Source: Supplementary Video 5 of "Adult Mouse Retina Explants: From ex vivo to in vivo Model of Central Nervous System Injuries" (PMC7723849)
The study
The authors culture small pieces of adult mouse retina, from which retinal ganglion cell axons grow out onto the dish, and use them to study growth cones, organelle transport and laser injury in single adult central nervous system axons.

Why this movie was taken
It is an example of live organelle imaging in an intact axon (no laser cut). PTEN-floxed mice received eye injections of AAV2-Cre, to delete PTEN in retinal ganglion cells and promote axon growth, and AAV2-MitoDsRed, which labels mitochondria with DsRed (red). Retinas were cultured two weeks after injection; live imaging in this study was done after about two weeks in culture, by confocal microscopy. There is one panel, with only the red channel. Arrows mark the direction of the soma (left) and growth cone (right). The printed clock runs from 00:00 to 05:00, read as minutes:seconds; about 301 distinct frames fit the one image per second stated for organelle tracking. Scale bar 10 µm.

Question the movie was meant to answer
How do individual mitochondria behave over five minutes in an uncut adult axon: does each change position or not, and if so, in which direction and how fast?

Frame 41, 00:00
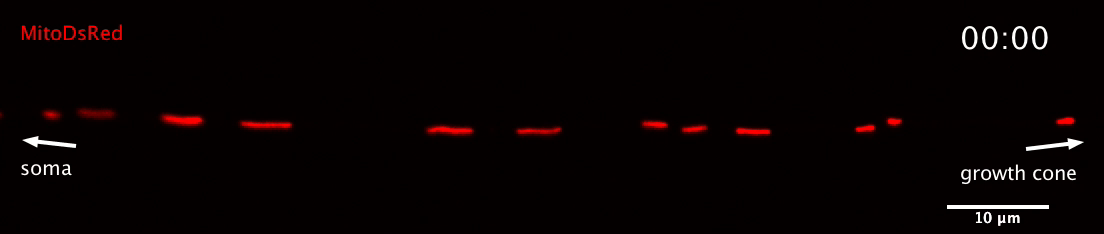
This is one axon of an adult retinal ganglion cell, regrown from a retinal explant after Cre was delivered to delete PTEN, which releases the mTOR growth pathway. Only its mitochondria are visible, through DsRed targeted to them; the axon's membrane and microtubules are unlabelled, so the row of organelles traces the shaft. From other work, axonal microtubules point their plus ends toward the tip, so kinesin-1, coupled through Miro and TRAK adaptors, carries mitochondria toward the growth cone, and dynein carries them back to the soma. Anchors such as syntaphilin hold others in place, where they supply ATP and buffer calcium. In mature axons most are typically parked. The recording asks which of these mitochondria travel, which way and how fast, with the axon uncut.

At the start, about a dozen separate mitochondria lie in single file along roughly 105 µm of axon. Those on the soma side include rods 4–5 µm long, while those nearest the growth cone are only about 1.5–2 µm. Stretches of up to about 15 µm hold none, so supply is local and uneven. The dimmer one near the soma end may lie slightly out of focus or carry less DsRed. The discrete, unswollen profiles give no sign of damage, but one frame cannot separate moving from anchored mitochondria; short ones are merely likelier candidates for transport.

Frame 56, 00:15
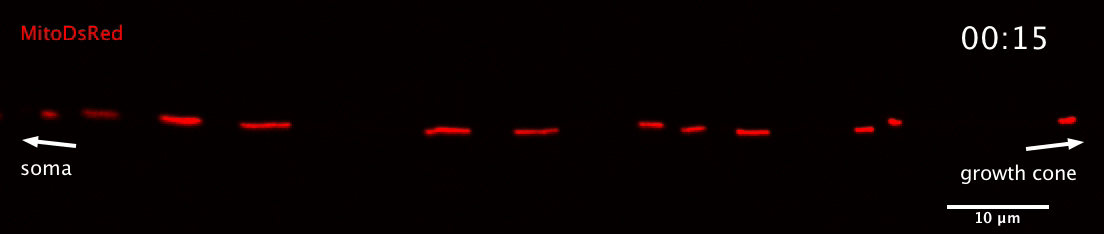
Every bright mitochondrion in this stretch of axon stays essentially parked for these 15 seconds. In other neurons, kinesin- or dynein-driven runs at roughly 0.3–1 µm/s would cover about 5–15 µm in this time, yet the same organelles keep their order and none leaves its place. Several mid-axon mitochondria sit 0.2–0.35 µm nearer the soma, and because neighbours shift together, slight flexing of the shaft or stage drift explains this better than motors. The dim one near the soma end lies about 0.4 µm toward the growth cone, against its neighbours, too little to call transport.

The stretches between them are not quite empty. A very faint speck slips about 2 µm toward the soma between 00:02 and 00:07, just soma-ward of the distal pair, and another does much the same beyond the pair between 00:09 and 00:13. Both move at roughly 0.5–1 µm/s. They may be small dynein cargoes carrying little DsRed, but so few points prove nothing.

The short mitochondria, including the one nearest the growth cone, are as still as the long rods, so size does not yet predict mobility. Anchoring, perhaps by syntaphilin, would explain this, but so would a pause between runs.

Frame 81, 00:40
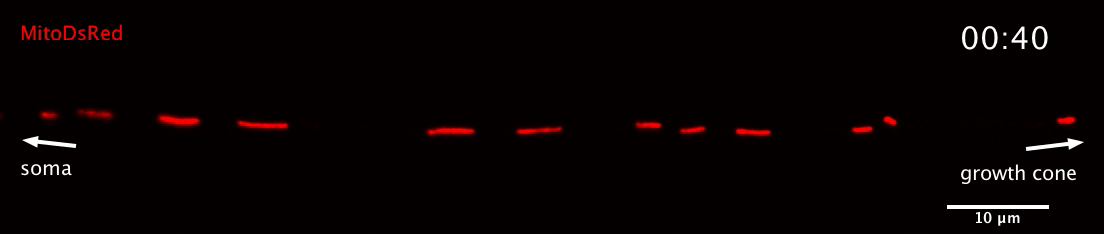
The bright mitochondria remain parked, and 40 seconds without a run makes stable docking likelier than a brief shared pause, though pauses can last minutes. At 0.3–1 µm/s, a motor-driven mitochondrion would have covered roughly 8–25 µm in these 25 seconds. Instead, displacements stay within about 0.5 µm, and none visibly divides or fuses.

Their small shifts are no longer shared: two long mid-axon rods sit about 0.3 µm nearer the growth cone, while neighbours on both sides sit slightly nearer the soma. Uniform stage drift cannot account for this; local flexing of the axon or give in the tethers probably can. The dim mitochondrion near the soma end slips back about 0.5 µm, as a held organelle that wobbles would.

Very faint cargo probably does pass them. From the soma edge at 00:15, specks appear successively farther out, reaching 60 µm along the axon by 00:28, on a line of about 4.4 µm/s toward the growth cone. A second series, at 00:35–00:40, runs outward at about 4.7 µm/s. Each is seen in only a few frames, so the linking is probable, not certain. Such speed suits a small kinesin-driven vesicle better than a mitochondrion; why it would fluoresce here is unknown.

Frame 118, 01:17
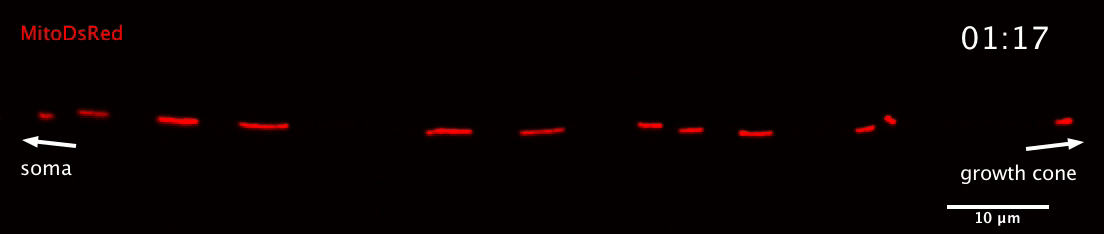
The mitochondria in this growing axon stay docked through 77 seconds, which strengthens the case for anchoring over a shared pause. Over the latest 37 seconds each fully visible organelle ends within about 0.4 µm of where it began. Neighbours again shift in opposite directions, as expected of tethered organelles in a slightly flexing shaft. The paired short mitochondria toward the growth cone remain separate. The dim one near the soma end brightens strongly and looks beaded for about 25 seconds, then continuous again and still brighter than before, so it probably came into focus rather than dividing. Sharper focus may simply have shown uneven matrix along its length.

A faint tip at the soma-side edge leaves view early in the interval. Its nearest neighbours have shifted 0.4–0.5 µm soma-ward since the start, so a shared wobble over the edge is the simplest reading, though a retrograde departure is not excluded.

In other work, cultured cortical neurons lacking both PTEN and SOCS3 move more mitochondria, mainly toward the growth cone (PMC5604968). If PTEN was deleted in this cell, that alone has not visibly set these organelles moving.

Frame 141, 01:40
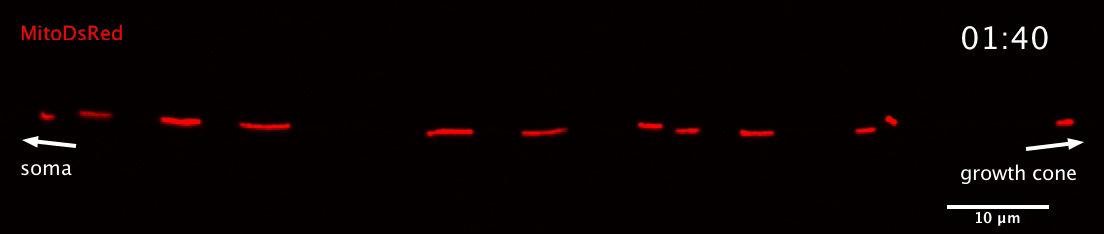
Docking still holds in this stretch of axon: none of the mitochondria makes a sustained run in either direction through 100 seconds. In these 23 seconds, motor transport at 0.3–1 µm/s would cover about 7–23 µm, but no organelle moves more than about 0.4 µm. Several on the soma side end 0.1–0.3 µm nearer the growth cone, a small, mostly shared shift that suggests a flexing shaft rather than separate motors.

One short mid-axon mitochondrion goes the other way, creeping about 0.3–0.4 µm toward the soma while its soma-side neighbour stays put, so the gap between them narrows from roughly 1.6 to 1.3 µm. This averages under 0.02 µm/s. Brief dynein pulls against a tether could produce it, as could slack in the anchor, and it is still within the wobble seen earlier. The two do not touch or fuse. The short mitochondrion nearest the growth cone is essentially still, so being short does not make it mobile here.

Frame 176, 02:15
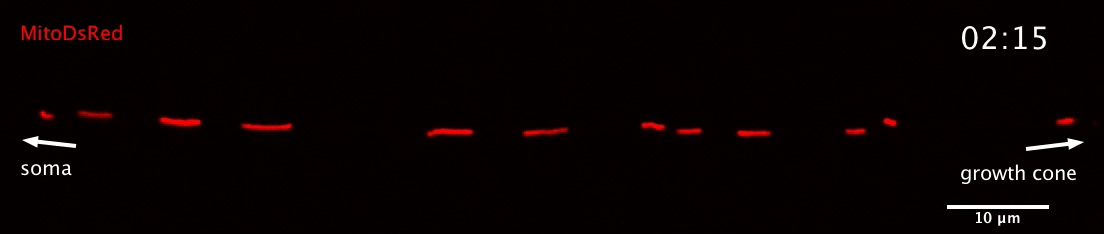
One mitochondrion now breaks from the docked pattern: the soma-side member of the paired short organelles toward the growth cone shifts about 1 µm toward the soma. It barely moves until about 02:10, then covers some 0.8 µm by 02:15, averaging roughly 0.16 µm/s. Its partner stays put, so the gap between them widens from about 0.8 to 1.6 µm. The organelle moves as a whole, keeping its length of about 2.1 µm, so it is displaced rather than stretched. Flexing of the shaft would not easily move one and spare the other, so this is probably a dynein-driven pull after partial or full release from its anchor. Whether it becomes a run or snaps back is still open.

Every other bright mitochondrion stays within about 0.3 µm, so docking still dominates. The mover is short, but equally short neighbours remain parked, so size alone does not release them.

A round, very faint body also appears beyond the last mitochondrion, at the growth-cone-side edge, at 02:14–02:15. It is much smaller and dimmer than the docked mitochondria and may be cargo entering from the distal axon.

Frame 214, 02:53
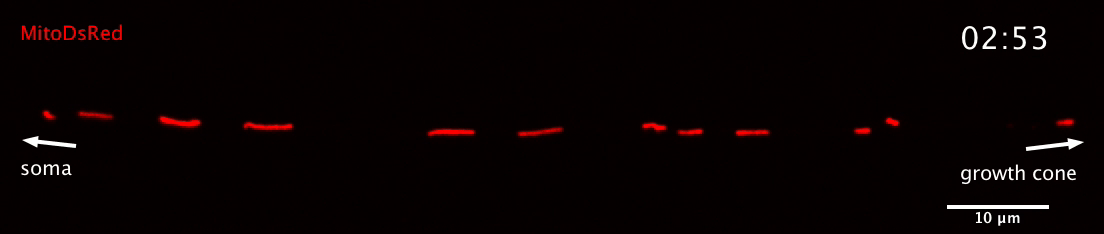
Dim DsRed-carrying bodies now run past the docked mitochondria toward the soma. One crosses from 100 to about 94.5 µm along the axon between 02:17 and 02:20, and another covers the 11 µm from near the last mitochondrion to the distal pair at 02:23–02:27, about 2.8 µm/s. At least one then halts beside the pair until about 02:32. Round and well under 1 µm long, they look like small dynein cargoes rather than the rods labelled here; DsRed-bearing lysosomes or autophagosomes are good candidates, since mitochondrially targeted DsRed can aggregate in lysosomes in other cells (PMC9674635). Sparser specks from 02:26 to 02:35 probably mark one faint body running outward at about 4.5 µm/s.

The short mitochondrion pulled earlier comes back instead of starting a run. Most of its roughly 0.7 µm return is complete by 02:20, which fits recoil on an anchor that held, or a counter-pull by kinesin. At 02:27–02:28 its growth-cone-side end then abruptly draws in by about 0.5 µm, so it shortens from 2.1 to 1.5 µm and rounds up. That contraction is a separate event, perhaps a fold or tilt.

The other bright mitochondria stay docked; one mid-axon rod wavers by about 0.5 µm. At 02:53 two dim bodies are heading soma-ward together.

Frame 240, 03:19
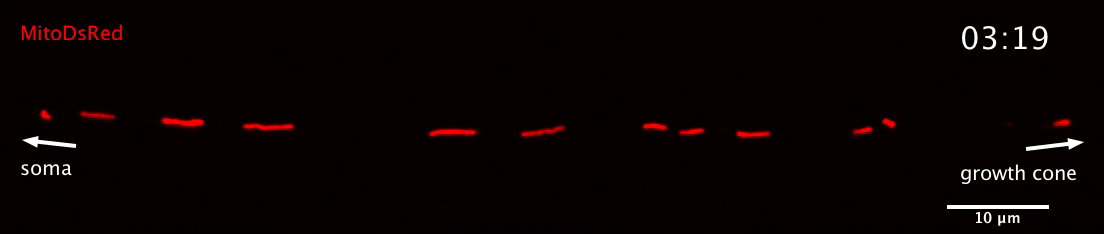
Two transport states coexist in this axon: the bright mitochondria stay docked while dim small bodies keep running toward the soma between them. The two seen at 02:53 cross from the last mitochondrion to the distal pair by 03:00, about 12 µm at roughly 1.6 µm/s, one close behind the other. Others stop on the way: one halts from 03:09 to 03:15 about 5 µm soma-ward of the pair, as retrograde cargo does when motors stall or it meets an obstacle. At 03:18–03:19 a new body passes the last mitochondrion, covering about 3.5 µm in one second. It lies near where a speck lay at 02:53, but it is a different one on the same path. Their soma-ward bias points to dynein.

No bright mitochondrion makes a run; net shifts stay within about 0.35 µm, order is unchanged, and none visibly divides or fuses. The one that had rounded up regains its length of about 2 µm. The pair tightens again, close to its original spacing, mostly because the growth-cone-side partner moves. The mitochondrion nearest the growth cone also moves soma-ward, mainly after 03:10. Such a shared, tiny shift suggests slack or flexing in the distal shaft rather than two separate dynein runs.

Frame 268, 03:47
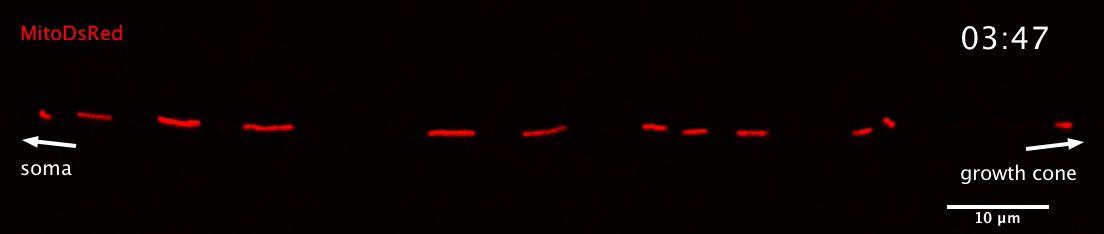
Dim cargo streams soma-ward along the axon while the bright mitochondria remain docked. Between 03:19 and 03:23 two bodies cross the 13 µm from the last mitochondrion to the distal pair at about 3.2 µm/s, one a second behind the other. From about 03:33 others flicker through the mid-axon gaps and cluster briefly beside a mid-axon mitochondrion at 03:37–03:41, probably pausing. At 03:47 another two are entering behind the last mitochondrion. That no speck stays at one spot there rules out a single stationary, flickering organelle.

No bright mitochondrion makes a run in these 28 seconds, and net shifts stay within about 0.4 µm. The short mid-axon mitochondrion that had crept toward the soma by 01:40 slips about 0.3 µm back toward the growth cone. Its soma-side neighbour stays put, so their gap reopens by about 0.4 µm. That reversal weakens the idea of slow retrograde transport and fits slack around a tether. Two neighbouring rods near the soma end instead drift 0.3–0.4 µm soma-ward together, probably because the shaft flexes locally. The mitochondrion nearest the growth cone changes tilt around 03:36–03:42 but hardly advances, as a held organelle can when its surroundings bend.

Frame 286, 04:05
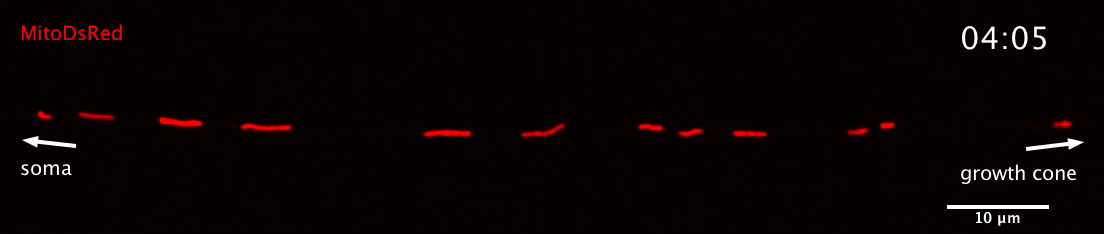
Soma-ward runs of dim DsRed-carrying bodies are now frequent and span a wide range of speeds, while the bright mitochondria stay docked. The two that entered at 03:47 reach the distal pair by 03:51 at about 3.2 µm/s. A slower one follows from 03:52, creeping at about 0.9 µm/s, then speeding up to reach the pair at 04:00, averaging 1.4 µm/s. In the largest mid-axon gap others run soma-ward at roughly 1.2–2.5 µm/s between 03:50 and 03:59, and at 04:05 another has just passed the last mitochondrion. From other work, retrograde signalling endosomes average about 1.4–1.9 µm/s in motor axons (PMC7054680), so dynein is the likely motor and small endolysosomal cargo a better fit than mitochondria, which travel more slowly. Nothing here identifies the cargo itself.

The bright mitochondria from mid-axon toward the growth cone mostly shift 0.1–0.4 µm soma-ward, while two near the soma edge shift slightly the other way, as in a shaft that flexes locally. The distal member of the pair swings into line with the shaft between 03:49 and 03:52, just as dim bodies arrive beside it. Passing cargo may have jostled it, though the match in time could be chance.

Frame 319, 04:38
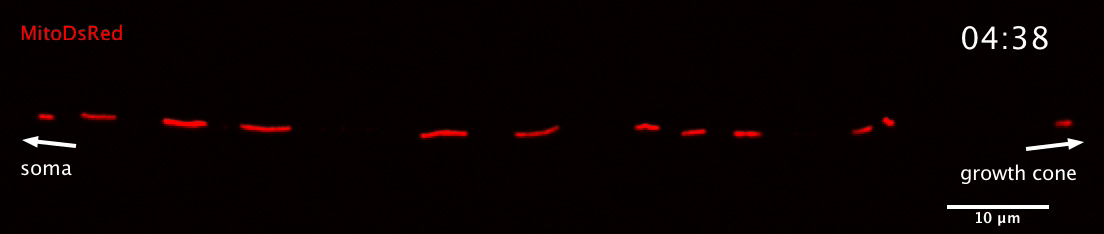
The bright mitochondria are still anchored at 04:38, while dim cargo runs past, stops and starts again. One body crosses from the last mitochondrion to the distal pair at 04:05–04:09 at about 3.1 µm/s, and a slower one at 04:19–04:28 averages 1.6 µm/s, then lingers beside the pair. Others park: one holds 04:07–04:15 near the soma-side rods, another stays about 5–6 µm soma-ward of the pair for many seconds. A third rests in the largest mid-axon gap from 04:28 to 04:34, then leaves soma-ward at about 1.3–1.5 µm/s. Stop-and-go travel like this is typical of retrograde endolysosomes and of autophagosomes in other neurons, so these bodies are probably motor-driven throughout. One brief run there at 04:24–04:26 goes outward at about 2.4 µm/s, so traffic is mostly, not wholly, retrograde.

Among the bright mitochondria the largest shift belongs to a mid-axon rod, which jumps about 0.5 µm toward the soma within two seconds at 04:19–04:21, roughly 0.25 µm/s, then stops. A brief dynein tug against a tether is likely, although its neighbours also end 0.4 µm soma-ward, so flexing contributes. Just beyond, two adjacent short mitochondria move apart by about 0.7 µm, as slack anchors would allow.

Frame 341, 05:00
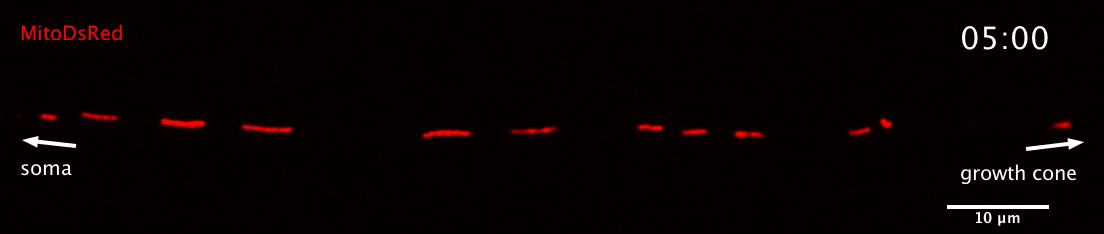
The recording ends with all twelve bright mitochondria still docked: none makes a run in these last 22 seconds, though motors at 0.3–1 µm/s could have covered about 7–22 µm. The mid-axon rod that jumped earlier moves little as a whole, about 0.15 µm soma-ward, and lies flatter after 04:53; its soma-side neighbour shifts about 0.2 µm toward the growth cone. The adjacent short pair closes by about 0.4 µm, partly undoing its separation, as slack tethers in a flexing shaft would allow.

Dim bodies still share the shaft with them. One moves off soma-ward in the largest mid-axon gap by 04:41, while others there and soma-ward of the distal pair stay within about 2 µm to the end. A faint speck beyond the last mitochondrion at 04:56 and one soma-ward of it at 05:00 would need about 3 µm/s to be the same body, a speed this cargo reached earlier, but two points cannot show it.

The axon's motors and tracks therefore work throughout, which makes selective anchoring of mitochondria, perhaps by syntaphilin, likelier than a general transport arrest. No anchor is labelled, and one short stretch cannot give a motile fraction for the axon.

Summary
A regrown adult retinal ganglion cell axon needs ATP and calcium buffering along its length. From other work, kinesin and dynein carry mitochondria along microtubules, while anchors such as syntaphilin hold many in place. Here two behaviours coexist. Twelve bright mitochondria, from short bodies to 4–5 µm rods, keep their order from 00:00 to 05:00, and none makes a sustained run, visibly divides or fuses. They wobble by tenths of a micron, sometimes with neighbours and sometimes against them, which suggests slack tethers in a flexing shaft. Between them, dim bodies well under 1 µm long travel along the same shaft. From 02:17 on, repeated runs go soma-ward at about 1–3 µm/s, with pauses of several seconds. A few fainter series, at 00:15–00:28, 00:35–00:40 and 02:26–02:35, probably run outward at 4–5 µm/s. The clearest event among the bright mitochondria comes around 02:10–02:15, when the soma-side member of the distal pair is displaced about 1 µm toward the soma and mostly recoils by 02:20, probably a dynein pull against a holding anchor. A mid-axon rod jumps about 0.5 µm soma-ward at 04:19–04:21, then stops.

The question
Answered for the bright mitochondria, partly for the rest. None of the twelve changes position by sustained transport. Comparing 00:00 with 05:00, most end within 0.5 µm of their starting place. The largest net shift is the growth-cone-side member of the pair, roughly 0.8 µm soma-ward, averaging about 0.003 µm/s. The fastest clear movements, at 02:10–02:15 and 04:19–04:21, reach about 0.16 and 0.25 µm/s toward the soma, then reverse or stop. Dim bodies do move: at least eight cross most or all of the 13 µm before the distal pair, all soma-ward, at 1.4–3.2 µm/s (for example 02:23–02:27, 02:53–03:00, 03:18–03:23, 04:05–04:09). Whether these are mitochondria is not shown. They are rarer and fainter before 02:14, but background noise also rises during the movie, so more traffic cannot be told from better visibility. Anchoring is inferred, not shown.

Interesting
First, soma-ward cargo passes parked mitochondria on the same shaft, so motors and tracks work and imaging has not stopped all transport. LysoTracker-labelled bodies in another uncut axon of this study make similar stop-and-go, mostly soma-ward runs at about 1–3 µm/s, and mitochondrial DsRed can aggregate in lysosomes in other cells (PMC9674635). Lysosomes or autophagosomes carrying DsRed are therefore my favoured guess, with moderate confidence; small mitochondria remain possible. Imaging MitoDsRed with a lysosomal marker and a second mitochondrial marker would decide.

Second, the mitochondrion that was pulled kept its length while pulled, then abruptly shortened from about 2.1 to 1.5 µm at 02:27–02:28, after recoil, and regained its length by about 03:00. Stretch during the pull does not explain this; a fold, tilt or brief contraction might. Inhibiting dynein, or removing syntaphilin, while imaging in three dimensions would test it.

Third, short mitochondria stay as still as long rods although the treatment is meant to promote growth. In cultured neurons lacking both PTEN and SOCS3, mitochondrial transport rises while that of late endosomes does not (PMC5604968). PTEN loss alone may not mobilise mitochondria, or this stretch may be mature. The stillness is certain, its cause is not. Compare axons with and without confirmed PTEN deletion, near and far from the growth cone.

